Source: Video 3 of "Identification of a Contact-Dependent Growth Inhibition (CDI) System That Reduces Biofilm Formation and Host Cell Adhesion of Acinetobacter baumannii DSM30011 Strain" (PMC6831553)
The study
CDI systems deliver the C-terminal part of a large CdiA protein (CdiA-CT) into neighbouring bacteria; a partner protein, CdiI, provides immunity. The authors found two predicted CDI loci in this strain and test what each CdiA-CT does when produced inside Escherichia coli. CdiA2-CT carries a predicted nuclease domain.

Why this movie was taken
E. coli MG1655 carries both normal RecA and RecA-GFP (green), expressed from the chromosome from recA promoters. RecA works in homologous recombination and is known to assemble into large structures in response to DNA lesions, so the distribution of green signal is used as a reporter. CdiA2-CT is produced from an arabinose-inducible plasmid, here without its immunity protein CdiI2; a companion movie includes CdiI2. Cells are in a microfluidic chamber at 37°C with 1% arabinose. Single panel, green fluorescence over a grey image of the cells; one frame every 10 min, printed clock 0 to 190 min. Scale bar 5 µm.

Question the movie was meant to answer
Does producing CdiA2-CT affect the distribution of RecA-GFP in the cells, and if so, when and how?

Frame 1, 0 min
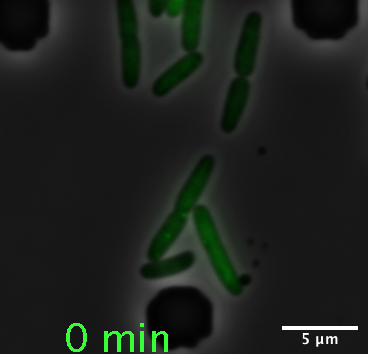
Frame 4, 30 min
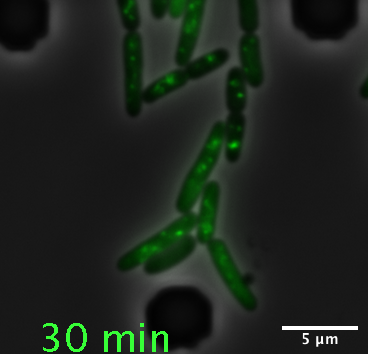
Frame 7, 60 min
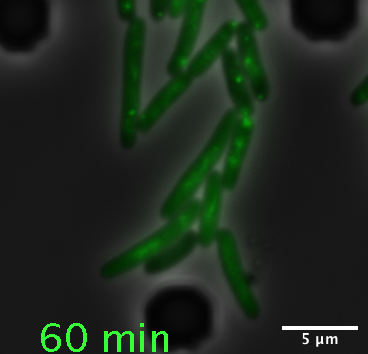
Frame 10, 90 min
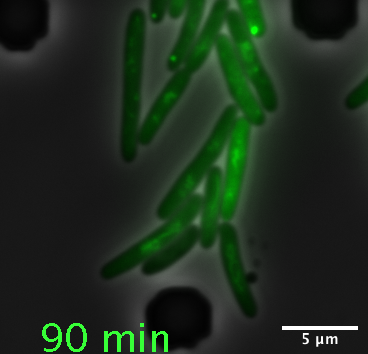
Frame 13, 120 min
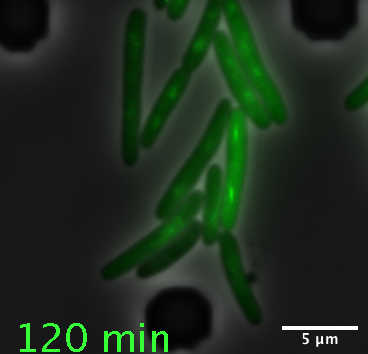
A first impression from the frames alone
A population-wide wave of RecA foci subsides under continued arabinose, and elongated RecA structures follow about an hour later. Frames: RecA is mostly diffuse at 20 min, in several foci per cell at 30 min, dimmer and partly returned to the cytoplasm by 40-60 min, and in streaks from about 90-100 min. Established: focal and bundled RecA can mark different lesion or repair contexts. Inference: the first wave may be active replication forks failing together, ending when no forks remain. Bundles would then mark residual breaks lacking an easy repair template. Alternatives are an early toxin pulse, repair catching up for a time, or a need for more RecA before bundling. The transience is not explained by the background.

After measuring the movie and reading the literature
RecA spots flare, thin out; long bundles later
In one movie of E. coli making a DNA-damaging toxin, 11 of 18 cell outlines suddenly held two or more spots of the repair protein RecA at 30 minutes, against 2 of 21 at 70 minutes, and about four cells showed long RecA strands some two hours after the burst; why this happens was not tested.

What was not tested comes first: no marker of forks, DNA ends, SOS or toxin level exists in this movie, there is no dead-toxin control, and only one field of unprotected toxin with RecA-GFP is available. Causes stay open.

The burst is real in this field. Outlines with two or more RecA spots go from 0 of 16 to 11 of 18 between clock 20 and 30 min. With a stricter threshold it is 6 of 18, so 'nearly all cells' is too strong. In both dividing pairs about half the signal moves into bright pixels and the cytoplasm dims, then refills by 40 min. One dark neighbour stays smooth in the same frames. Controls have scattered spots, not a synchronous burst, although the immunity movie reaches a similar spot signal at 20 min and has two or more spots in 4 of 20 outlines then.

The decline is narrower than described. Multi-spot outlines fall to 2 of 21 at 70 min, after the microscope was refocused, so focus sag is not the whole answer. But outlines with at least one spot stay common, 13 of 21 at 70 and 10 of 21 at 80, and fall only at 90 min, 4 of 24. The left vertical cell does not decline by 70 min. Cells lose many-spot patterns first; single, often polar, spots last longer.

Long bundles come later than stated. Pieces at 80-140 min are at most 1.4 um; 2-4 um structures appear from 150 min, in about four cells by eye. The length measure also gives long objects in the crowded control, so it supports but does not prove this.

The best reading, about even odds, is a staged DNA-damage response with rising RecA. The order of early complexes and later bundles is published after UV (PMC6363387), and transient foci versus bundles is known for different breaks (PMC6028544). Fork failure, nucleoid loss, or spots merging under rising free RecA remain possible.

The paper reports structures from 20 min in most cells and bundles, and Figure 3 shows 0, 20, 60 and 160 min. It does not describe the decline in the passages read. Its arrows mark bundles at 20 and 60 min outside the movie crop, and some clusters keep foci at 60, so the two-phase order does not hold for the whole field. The figure and movie clocks seem to differ by 10 min. What is left as new is the timing for this toxin in one field: a modest new case of a known behaviour.

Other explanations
All untested.
1. First reader's fork model, about 12%. For: sudden, several foci per cell; a replication-dependent break gives a transient focus and no bundle. Against: no replisome marker; RecA* after UV is mostly away from replisomes; >=1-spot outlines persist.
2. Chromosome loss or reorganisation, about 13%. For: HU contrast in Movie 1 falls from CV 0.70 at 60 to 0.39 at 110 min, near the fall of >=1-spot outlines at 90 min. Against: the fall in multi-spot outlines is earlier; different strain, possibly different clock.
3. No real clearing: spots merge into one or a few per cell and contrast drops as free RecA rises, about 12%. For: >=1-spot outlines 13/18 at 30 and 13/21 at 70 while >=2 fall 11/18 to 2/21. Against: spot signal fraction falls 1.47 to 0.47% over that time, which rising free RecA alone might also cause.
4. Toxin pulse, about 6%; arabinose is continuous by Methods, toxin unmeasured.
5. Focus, display or phototoxicity as main cause, about 5%. For: focus sag, and partial recovery of spot fraction on refocus; control Movie 4 has >=2 spots in 5/15, 2/17, 4/20, 4/23 outlines at 0-30 min. Against: the dark cell stays smooth in the same frames and multi-spot outlines stay low after refocus.
6. RecA storage bodies or fusion aggregates, about 2% for the whole sequence, though likely for some polar spots at 50-90 min.

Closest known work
Nearest, PMC6363387 (opened): E. coli after UV, RecA storage structures dissolve, early SOS complexes form, DNA-bound bundles later, polar stores reform. Same order; differs in one UV dose, not a continuing toxin, and slower timing. Left as new: only the timing for this toxin under continued inducer, in one field.
PMC6028544 (opened): replication-dependent break gives a transient focus, no bundle; cites I-SceI bundles lasting about 1 h.
PMC8443446 (opened): spot becomes a thin filament within minutes at a Cas9 break; repair 15±5 min.
PMC9363994 (opened): mitomycin C gives more RecA and bundles; no wave in passages read.
PMC12462666 (opened by keyword): stepwise nucleoid change after ciprofloxacin; no matching RecA wave in passages read.
Lesterlin 2014 was not returned by the search and was not opened.

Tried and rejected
Focus drift as sole cause of the decline: rejected for multi-spot outlines (2/21 after refocus), but it does contribute (spot fraction 0.27 to 0.47% on refocus). Saturation at the burst: none. Repeated frames: none in the main movie; Movie 1 frames 2 and 3 are nearly identical. Whole-field spot fraction as the discriminator from control: rejected, Movie 4 reaches 1.39%. Ridge length as stand-alone evidence of bundles: rejected, not specific in crowded Movie 4. Dark-cell outline at 60 min: merged, discarded.

